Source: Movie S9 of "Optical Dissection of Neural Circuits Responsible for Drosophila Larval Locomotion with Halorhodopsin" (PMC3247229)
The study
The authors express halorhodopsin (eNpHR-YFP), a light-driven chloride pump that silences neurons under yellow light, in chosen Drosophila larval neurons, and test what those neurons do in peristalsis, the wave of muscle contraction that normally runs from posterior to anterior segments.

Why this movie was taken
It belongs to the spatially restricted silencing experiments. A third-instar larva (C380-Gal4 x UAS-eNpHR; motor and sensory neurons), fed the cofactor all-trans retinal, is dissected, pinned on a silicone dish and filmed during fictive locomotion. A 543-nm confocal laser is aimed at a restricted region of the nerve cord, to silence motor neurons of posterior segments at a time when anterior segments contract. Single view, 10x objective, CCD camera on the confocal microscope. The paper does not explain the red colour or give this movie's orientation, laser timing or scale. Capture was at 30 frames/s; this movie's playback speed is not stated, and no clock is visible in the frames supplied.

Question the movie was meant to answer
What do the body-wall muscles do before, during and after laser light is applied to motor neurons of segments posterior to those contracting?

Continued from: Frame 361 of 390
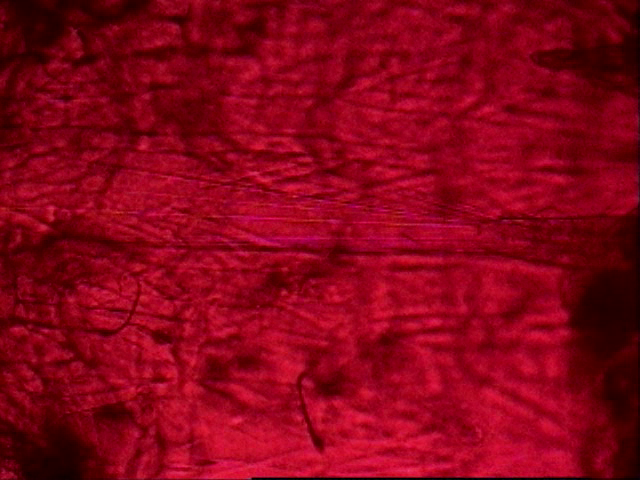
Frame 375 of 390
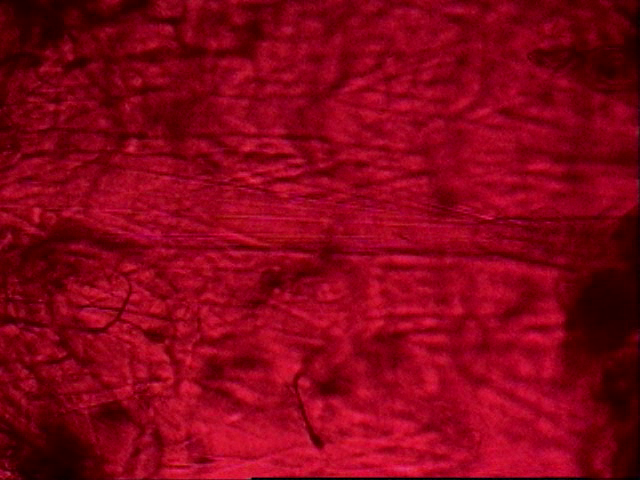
The pull toward the presumed tail continues but is slowing, and the fold beneath the distal nerves rises again. From about frame 366 the dark ridge that had smoothed out becomes a broader, darker arch. Its crest stays nearly in place while the bright spots and curved strand around it slide steadily tailward.

Tissue moving past a standing fold could mean that motor neurons are shortening muscles at or near the edge of view. But the tail-most wall still moves almost as far as the wall just ahead of it, so little or no length is being lost there, and slack tissue or defocus as the fold lifts could look similar. Displacement still falls off toward the cord, so the wall between continues to be stretched, as expected if the pull comes from beyond the tail edge. The isolated strand's midline end moves only a little and its lateral end stays put.

No laser spot is evident. Renewed posterior output is plausible, but the wall has not reversed into a forward stroke, so a new wave remains unproven.

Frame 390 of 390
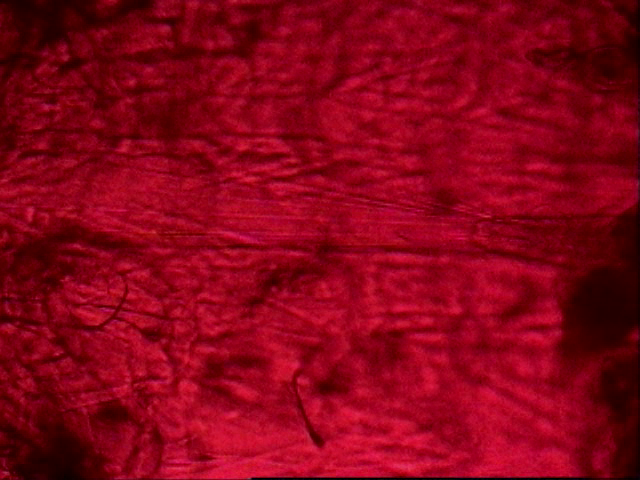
The tailward slide is dying away as the movie ends. The curved strand and bright spots beneath the distal nerves creep only a little farther, the isolated strand is essentially still, and the cord tip holds. At the tail edge of the leading flank, the outermost wall now lags slightly behind the part ahead, a shortening of perhaps one or two per cent. That could be the first sign of a posterior contraction, but it is close to the limit of what can be followed at the edge of view. The oblique dark crease nearer the cord on the other flank stays deep; slack or defocus could deepen it as readily as muscle shortening.

No laser spot returns, and no forward stroke begins, so a second wave remains unproven.

Overall, a contraction wave travelled forward from the tail to the muscles beside the cord. It was already under way before the light, moved on at a similar rate through the first illumination and continued into the dark gap. That fits anterior contraction not needing the lit posterior motor neurons at that moment, although effective silencing was never shown independently.

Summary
In this pinned larval body wall, motor neurons in the ventral cord drive segmental muscles, which tug on their neighbours as they shorten. Playback speed is unstated, so times are frame numbers. Before the laser (151–225), the tail-most wall on one flank shortened by about 15%, drawing the wall ahead tailward. From about frame 190 the contraction moved forward segment by segment, each stretch shortening by roughly 15–25% and then lengthening behind the wave. The laser lit the posterior cord from 226 to 260, where halorhodopsin should hyperpolarise motor neurons and any C380 sensory axons. The wave went on at a similar rate, passing the cord tip on both flanks, and continued beside the cord through the dark gap (261–271). Light returned at 272–286. The wall recoiled tailward from about 274, tail first, fastest near 286, then slowly until about 324. Muscles beside the cord stayed short until about 330, when their release accompanied a faster tailward slide. This faded by 390 with no forward stroke.

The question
The movie answers this largely, within one wave. Before light, contraction travels forward (190–225). During light, it is not arrested: segments ahead of those already passed are still recruited, up to the muscles beside the cord (226–260), and shortening continues unchanged at light-off (261–266). This fits anterior contraction not needing concurrent output from the lit posterior motor neurons. After light, no posterior segment rebounds; relaxation follows (274–324), then a tailward slide that could precede another wave (325–390). Companion movies give context. In Movie S7, light on A2 motor neurons as the wave approached made contracted muscle lengthen under light, shorten again in the first gap and stall until light ended; in Movie S8, light on a quiet preparation produced no visible contraction. So the same method can stop a wave when aimed at other neurons. Gaps remain: silencing of the lit cells has no electrical readout, the segments they serve are inferred, and the movie holds no unlit wave or retinal-free control.

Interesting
The second exposure is ambiguous. Segments level with the cord tip lengthened about ten frames after light returned (283–286), roughly the lag in Movie S7 once its half speed is allowed for. Yet slowing began in the dark, relaxation ran tail to head, and no rebound followed light-off. Ordinary relaxation is likelier; confidence is moderate. Repeat with light timed randomly within the wave.

The two flanks behave unequally: one moved about twice as far, and its wave was the more orderly (190–290). Left and right motor output may differ, but the difference began before the light, so an uneven beam cannot be the sole cause; uneven pinning is equally likely. Confidence in the inequality is high, in its cause low. Image calcium in both sides' muscles.

Nerve strands along the cord's edge bow into loops as the wave reaches that level (about 252–260), stay looped and straighten by 361 as the wall slides back. Slack may protect axons from stretch during crawling. The shape changes are fairly certain; focus could contribute. Track fluorescent nerves in three dimensions while stretching the wall passively.

